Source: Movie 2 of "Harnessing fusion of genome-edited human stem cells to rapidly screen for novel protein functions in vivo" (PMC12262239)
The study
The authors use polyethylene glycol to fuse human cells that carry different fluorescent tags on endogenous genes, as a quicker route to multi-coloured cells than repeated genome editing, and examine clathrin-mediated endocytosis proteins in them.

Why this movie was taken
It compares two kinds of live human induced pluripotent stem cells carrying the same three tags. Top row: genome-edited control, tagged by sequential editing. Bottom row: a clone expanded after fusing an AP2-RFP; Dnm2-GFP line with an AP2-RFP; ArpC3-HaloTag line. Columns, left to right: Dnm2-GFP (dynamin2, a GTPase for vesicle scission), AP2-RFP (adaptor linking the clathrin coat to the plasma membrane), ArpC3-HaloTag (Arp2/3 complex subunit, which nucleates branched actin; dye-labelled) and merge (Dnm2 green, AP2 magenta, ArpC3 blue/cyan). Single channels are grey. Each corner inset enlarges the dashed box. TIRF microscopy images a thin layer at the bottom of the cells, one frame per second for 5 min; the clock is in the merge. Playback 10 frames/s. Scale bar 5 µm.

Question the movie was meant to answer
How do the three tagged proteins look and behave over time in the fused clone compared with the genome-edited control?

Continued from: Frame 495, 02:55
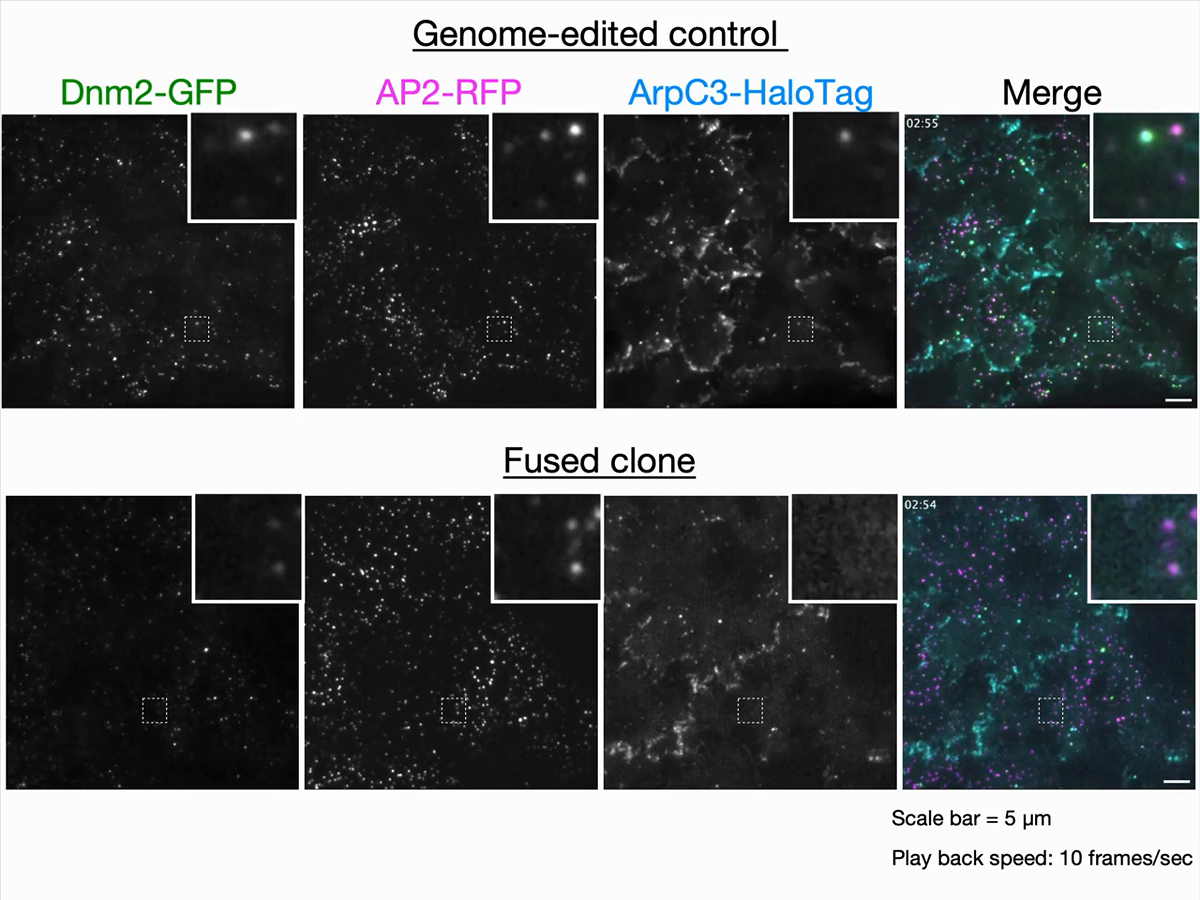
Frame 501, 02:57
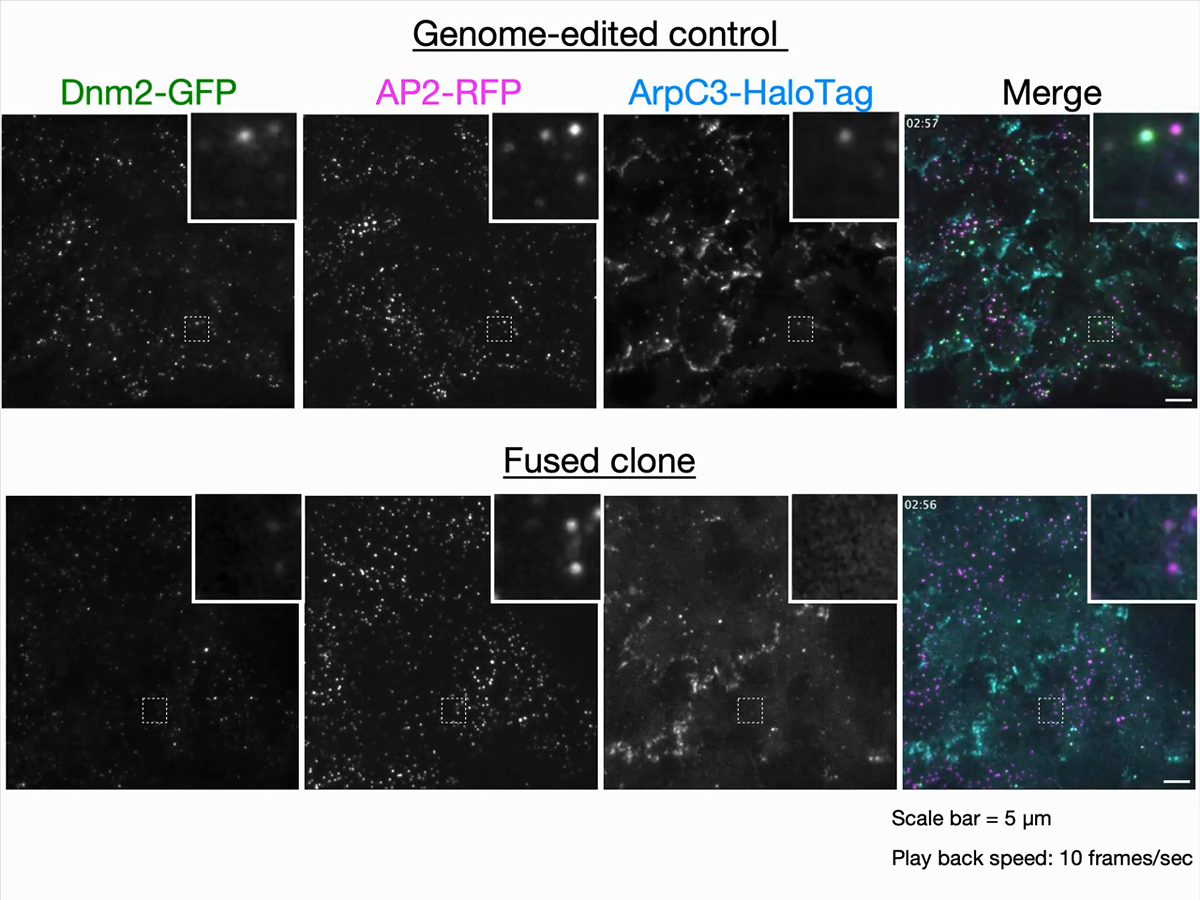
In the fused clone, the inner coats lose the faint Dnm2 they carried while keeping their AP2. Dnm2 fades at the lowest coat over about two seconds, yet its AP2 stays bright and ArpC3 never rises above background. Since the coat survives, this looks more like a brief dynamin2 visit, or flicker near the detection limit, than scission, and these pits still appear early or stalled.

In the control, the slow pit remains in its late phase, with Dnm2, AP2 and compact ArpC3 all still present. Its Dnm2 wavers without the abrupt, lasting drop expected after scission, so a slow neck and a cluster firing in turn both remain possible. The AP2-rich neighbour and the newer coat below it hold their stages. On the slow pit's other side, a weak AP2 spot becomes a little clearer, possibly a coat starting to assemble, though the change is close to flicker. The larger ArpC3 bands keep their layout in both cell types.

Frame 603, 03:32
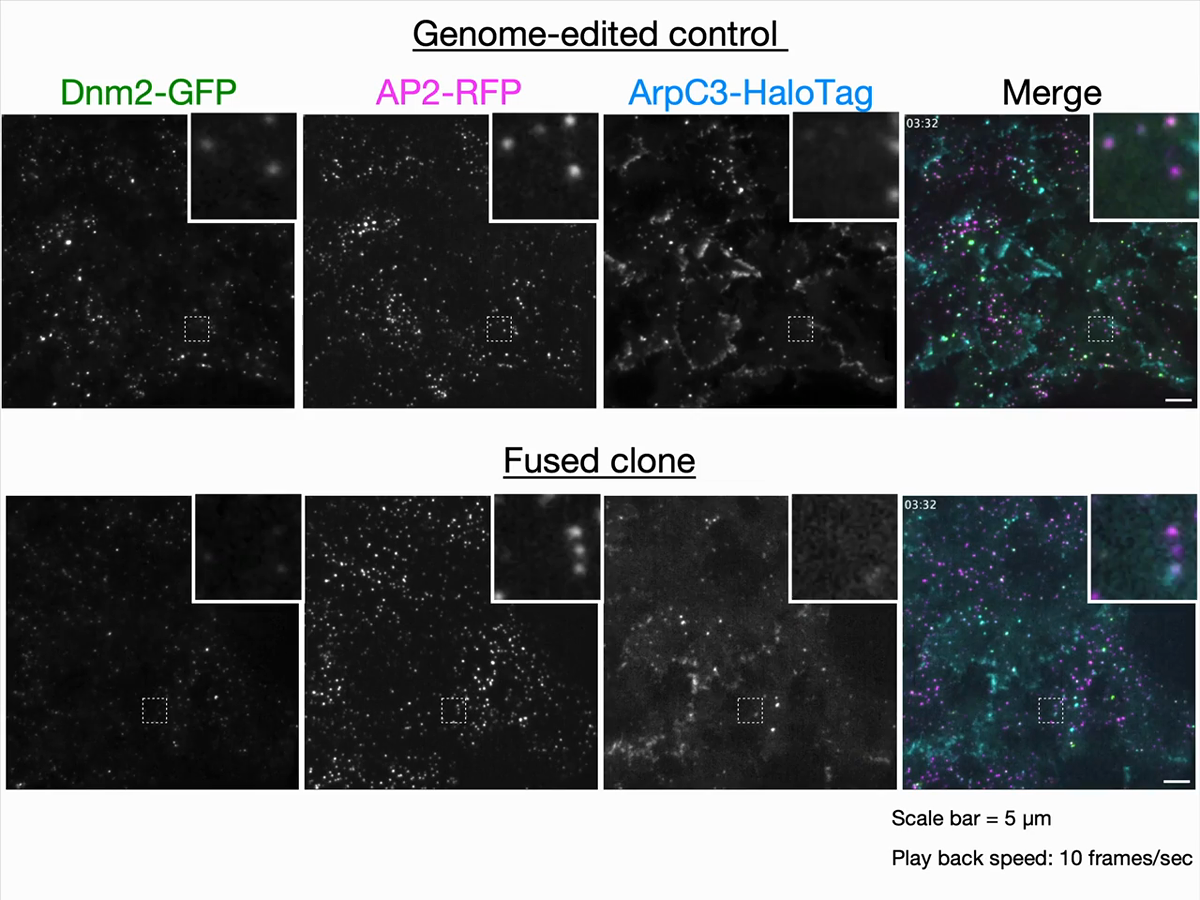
In the control, the slow three-protein pit finally finishes. Its Dnm2 drops sharply at about 03:00, ArpC3 is strongest just afterwards, near 03:05, and then fades until about 03:28. Sudden dynamin2 loss with actin outlasting it fits delayed scission rather than a permanent stall, though departure is not seen. Its AP2 dims by about a third but a weak spot is still there at 03:32, as at the earlier long-lived pit, so a remnant coat again outlives the burst. The weak AP2 spot beside it and the newer coat below both strengthen, as growing coats should, and now carry modest Dnm2 without clear ArpC3.

In the fused clone, the lowest inner coat enters a late phase. ArpC3 is faint there at about 03:05, clear from 03:10 to 03:25 alongside weak Dnm2, and AP2 halves over the same seconds; then ArpC3 and Dnm2 fade while dim AP2 remains. The ArpC3 spot stretches to one side of the coat near 03:20–03:30; from other work, actin at pits is often one-sided (PMC9217951). That coat was therefore not simply stalled. Internalization from a cluster or a failed attempt could each leave AP2 behind.

The clone's large ArpC3 band breaks up and dims by about a quarter, probably as protruding margins remodel.

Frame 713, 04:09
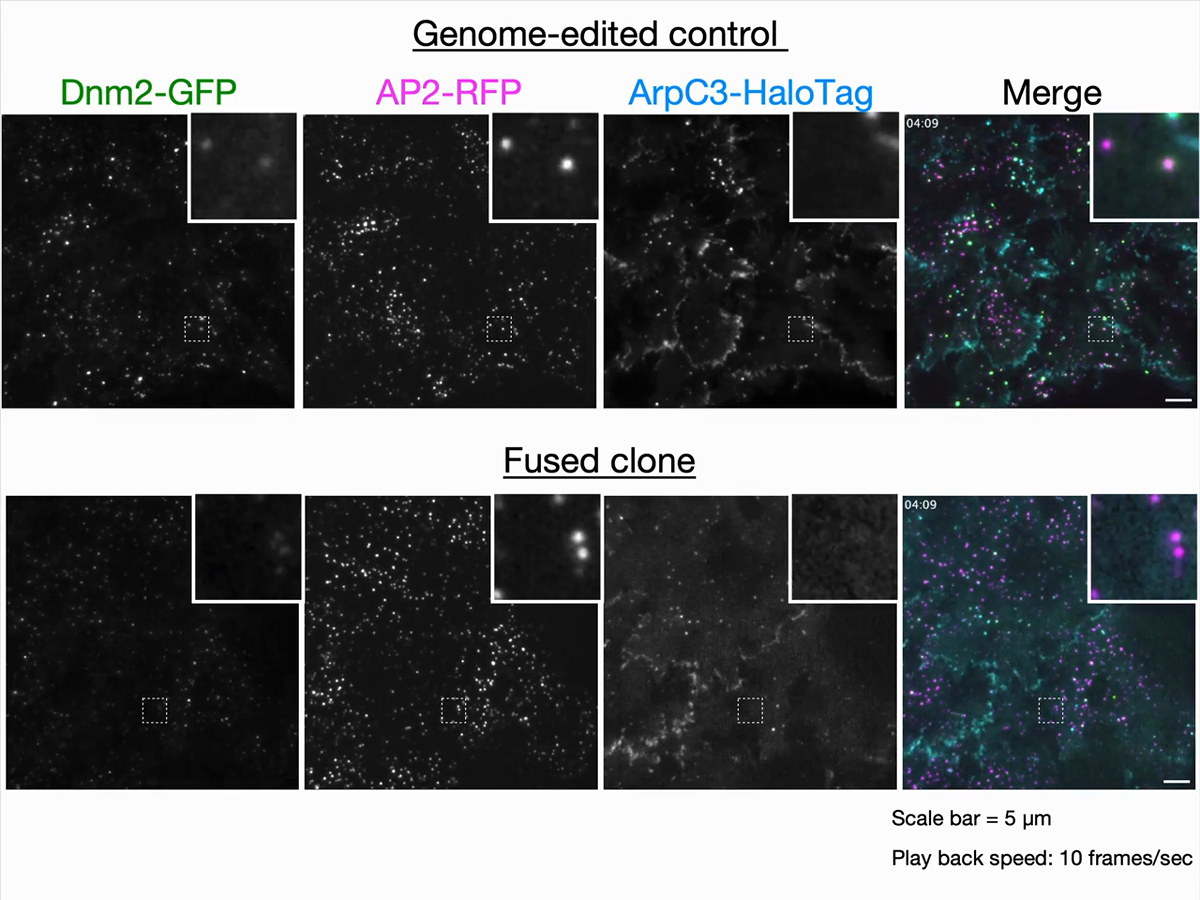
In the fused clone, the lowest inner coat shrinks further after its ArpC3 and Dnm2 burst but does not vanish. Its AP2 holds at about 40% of its former level near 03:50 and a weak spot is still there at 04:09, while its two neighbours brighten strongly. Partial internalization from a cluster fits, and so does slow disassembly after a failed attempt; a clean departure is not shown. The two neighbours gain no clear ArpC3 and only hints of Dnm2, so they probably remain early or stalled.

In the control, the slow pit's bright AP2-rich neighbour, now at the inset's upper edge, runs through a quick late phase. Dnm2 and ArpC3 rise on its strong coat from about 03:47, Dnm2 peaks near 03:55–04:03, and by 04:09 its AP2 is weakening. It had carried AP2 for more than two minutes, so a long wait again ended with actin and dynamin2 together. Intense ArpC3 foci beside the inset at about 03:35–03:50 lack AP2 and belong to other actin structures. The two growing coats keep strong AP2 without ArpC3; the lower one shows more Dnm2 in the merge, possibly the start of its late phase.

The clone's broken ArpC3 band has become thinner, more continuous arcs without regaining its brightness, so branched actin there is turning over.

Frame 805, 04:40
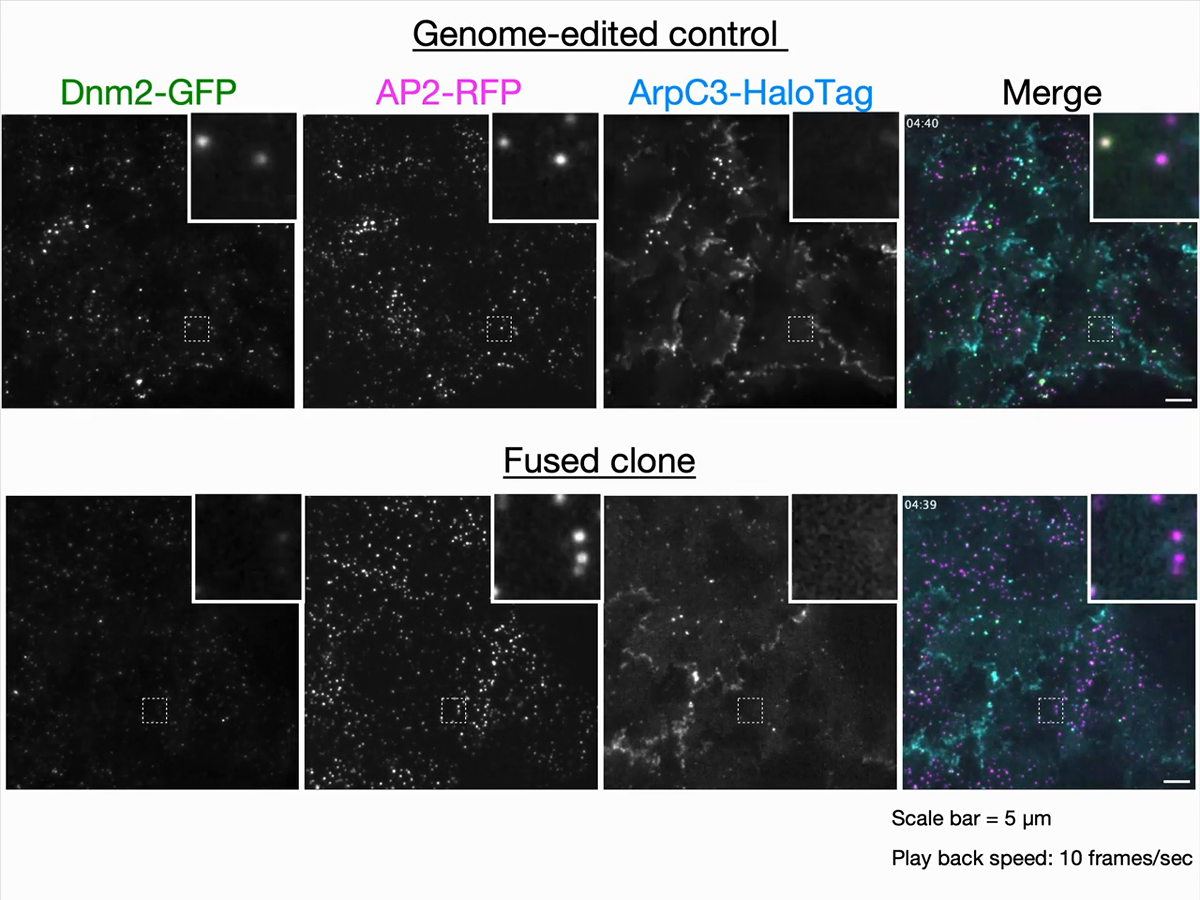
In the control, one of the two growing coats moves into a Dnm2-rich stage. The left coat already carried modest, wavering Dnm2, which climbs steadily from about 04:25 and is strongest around 04:35, while its AP2 dims and ArpC3 stays at background. This fits dynamin2 gathering on a narrowing neck, with actin either absent, too weak to see or still to come. The AP2 coat remains, so scission is not shown. The lower coat turns AP2-dominated again by 04:14, so its apparent late start was only a brief Dnm2 visit. The upper-edge pit loses its AP2 and Dnm2 by about 04:15 with ArpC3 lingering a few seconds longer, completing that late phase; a separate weak AP2 coat grows about half a micrometre away.

In the fused clone, the two bright coats persist with only faint Dnm2. The weak AP2 below them is what remained after the earlier ArpC3 burst, and the lower bright coat shifts toward it, so a new pit is not needed to explain it.

Branched actin keeps remodelling at larger scale: the clone's scalloped arcs persist but gain an intense ArpC3 focus, and the control's loop opens and partly disassembles.

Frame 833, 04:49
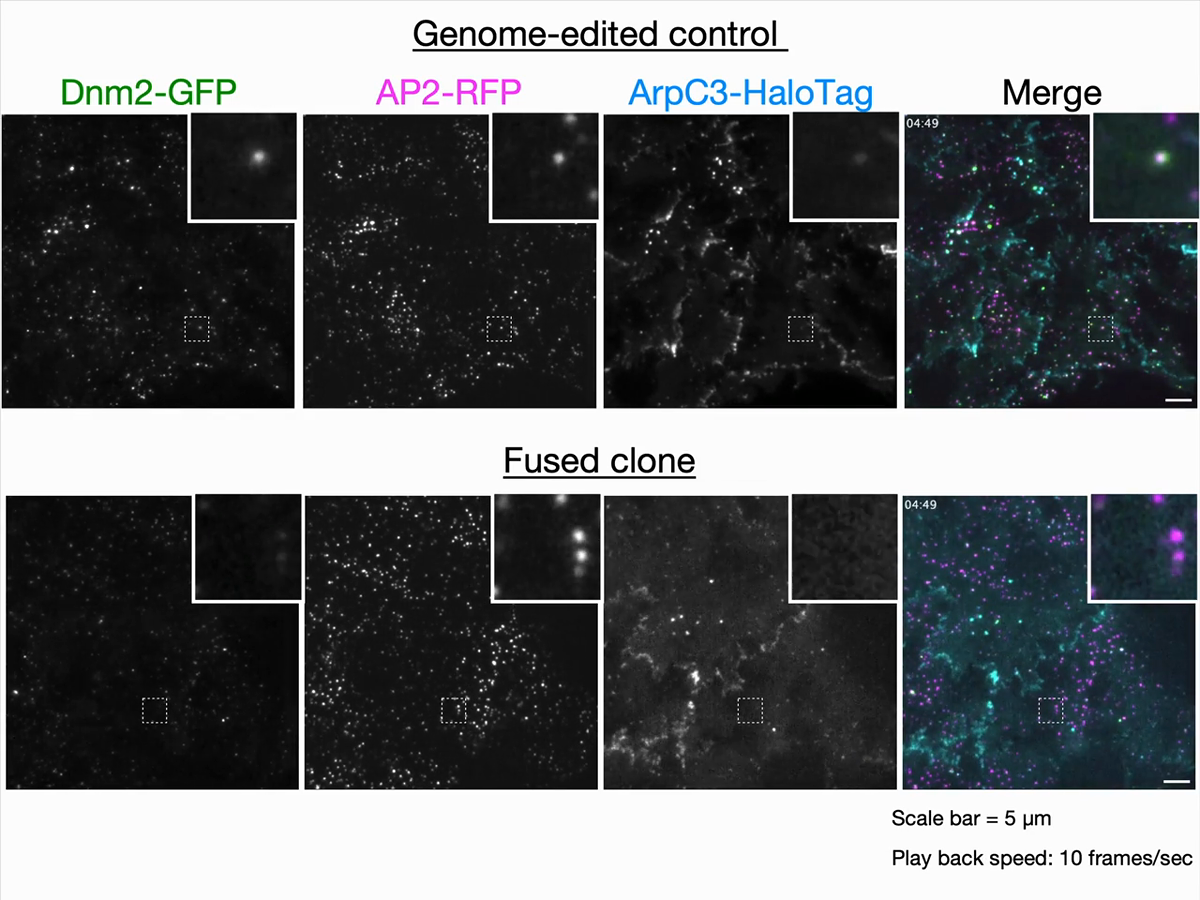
In the control, the left coat completes the Dnm2-rich stage it had been building. Dnm2 vanishes abruptly from its own channel between about 04:42 and 04:45, AP2 fades over the next few seconds, and by 04:49 nothing remains there. The merge keeps the spot until about 04:46, so the timing is good only to a few seconds. Sudden dynamin2 loss followed by loss of the whole coat fits scission and internalization. ArpC3 stayed at background through this late phase, so this pit probably finished with little or no branched actin. That is not unusual: from other work in a triple-tagged stem-cell line, about 30% of events finish without detectable ArpC3 (PMC9217951).

The lower coat now enters its own late phase: Dnm2 climbs strongly, a faint ArpC3 spot joins from about 04:45, and AP2 remains. Unlike its earlier brief Dnm2 visit, this rise is sustained and accompanied by Arp2/3.

In the fused clone, the two bright coats keep strong AP2 with only faint Dnm2 and no clear ArpC3. The weak AP2 below them persists as a remnant or a site starting again, and the intense ArpC3 focus in the arcs grows larger.

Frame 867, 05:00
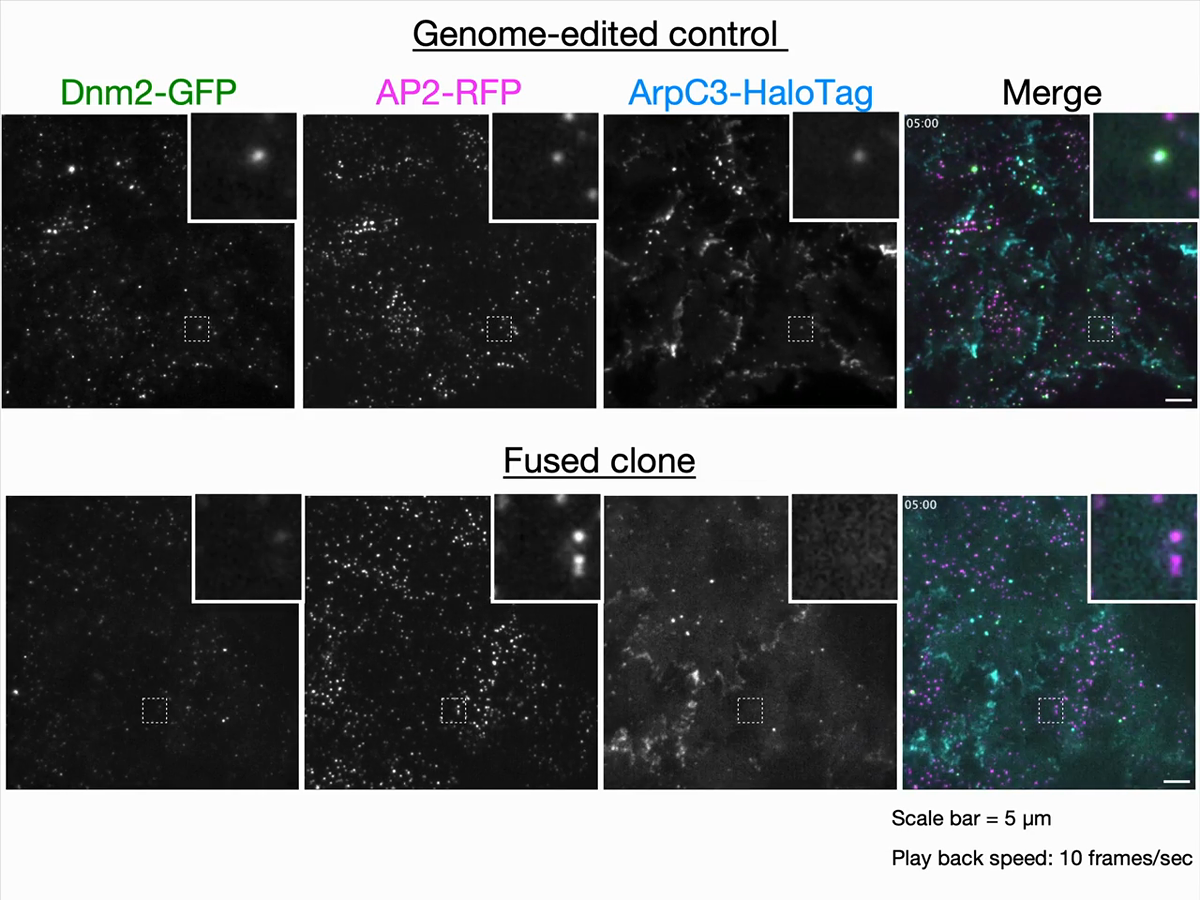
In the control, the lower coat advances through its late phase but does not finish before the movie ends. Its ArpC3 spot grows clearer while AP2 dims, and Dnm2 stays strong; the merge shifts from a mixed signal to a Dnm2-rich one. This fits branched actin and dynamin2 acting on a narrowing neck as the AP2 share falls, but no abrupt Dnm2 loss marks scission.

In the fused clone, the two bright coats keep strong AP2 with only a trace of Dnm2 and no ArpC3. The weak AP2 beneath the lower one strengthens until the two nearly merge, as a coat rebuilding beside it would. The intense ArpC3 focus in the arcs shrinks slightly, so that actin is turning over again.

Across the movie, AP2 coats in both cell types gain ArpC3 and Dnm2 before dimming or disappearing, so fusion appears to preserve the core behaviour. The clone also differs: its brightest AP2 puncta gain about 70% in brightness over five minutes against about 15% in the control, while the share of its puncta with detectable Dnm2 falls from about 59% to 41%. Coats may be accumulating there, although one field of each cell type cannot settle why.

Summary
Human stem cells internalize membrane through clathrin-coated pits. From other work, AP2 builds the coat, Arp2/3 makes branched actin that helps bend it, and dynamin2 cuts the neck. In both cell types, coats matured independently of their neighbours, and some gained Dnm2, with or without ArpC3, before fading.

In the control, a long-lived pit gained ArpC3 and Dnm2 at about 01:35–01:49, lost Dnm2 before ArpC3 by 02:11, and left AP2 that faded only by about 02:36. A slower pit held all three proteins from about 02:26, lost Dnm2 at about 03:00 and ArpC3 by about 03:28, and kept weak AP2. Another gained Dnm2 from about 04:25 and vanished by 04:49 without visible ArpC3.

In the fused clone, one pit gained ArpC3 by 00:54 and Dnm2 peaked near 01:17, but AP2 faded only slowly after Dnm2 was lost by about 01:32. The clearest sequence came next door: ArpC3 at 01:51–02:07, Dnm2 near 02:04–02:08, and most of the coat lost by about 02:10. A third pit showed ArpC3 at 03:10–03:25, and its AP2 halved without vanishing. Scission was inferred, never seen directly. Larger ArpC3 structures, probably protruding margins, remodelled throughout.

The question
The movie answers partly. Both cell types show punctate AP2 and Dnm2, and ArpC3 in pit-sized spots and larger bands (00:00, 05:00). The fused clone repeats the broad behaviour: an AP2 coat recruits ArpC3 and Dnm2, then dims or disappears (01:51–02:18). The control offers the comparison at 01:35–02:11 and 02:26–03:32.

Appearance differs. Clone Dnm2 puncta are about half as bright and ArpC3 stands out less from diffuse signal, whereas AP2 is bright; single-parent tag dosage, dye labelling or display scaling could explain this. Dynamics differ modestly too. Of the 150 brightest AP2 puncta, about 71% were still present 60 s later in the clone against 53% in the control; at 120 s the figures were alike, at 37% and 35%. ArpC3 outlasted Dnm2 at the control pits whose endings could be followed inside the inset, but left before Dnm2 at two of three in the clone. With one field per cell type and few pits followed, these are hints. Equal recruitment rates or scission efficiency are not shown.

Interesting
1. The control pit that finished without visible ArpC3 lost its whole coat within seconds (04:42–04:49), while several ArpC3-positive sites kept AP2 for tens of seconds after Dnm2 left (00:40–01:35, 02:00–02:36, 03:00–03:45). From other work, about 30% of events in a similar stem-cell line lack detectable ArpC3, and ArpC3-positive ones live longer (PMC9217951). Actin may be used at larger or clustered coats that are only partly internalized. Confidence is low to moderate. Test: track many pits by ArpC3 status and measure leftover AP2, with and without the Arp2/3 inhibitor CK-666.

2. A tight group of bright AP2 puncta in the control is present at 00:00, 00:58, 02:19, 02:57 and 05:00. It could be a plaque-like domain or a hotspot where pits keep re-forming. The group's persistence is clear; its nature is not. Test: super-resolution or correlative electron microscopy, and photobleaching for AP2 turnover.

3. In the clone, the brightest AP2 puncta gained about 70% in brightness over five minutes (control about 15%), and the share with detectable Dnm2 fell from about 59% to 41% (control 68% to 62%). Coats may accumulate because scission slows, perhaps from light stress or doubled genome content; a shift in focus or Dnm2-GFP bleaching could contribute. Confidence in the trend is good, in its cause low. Test: repeat at lower light in several fused and edited clones, and measure transferrin uptake.

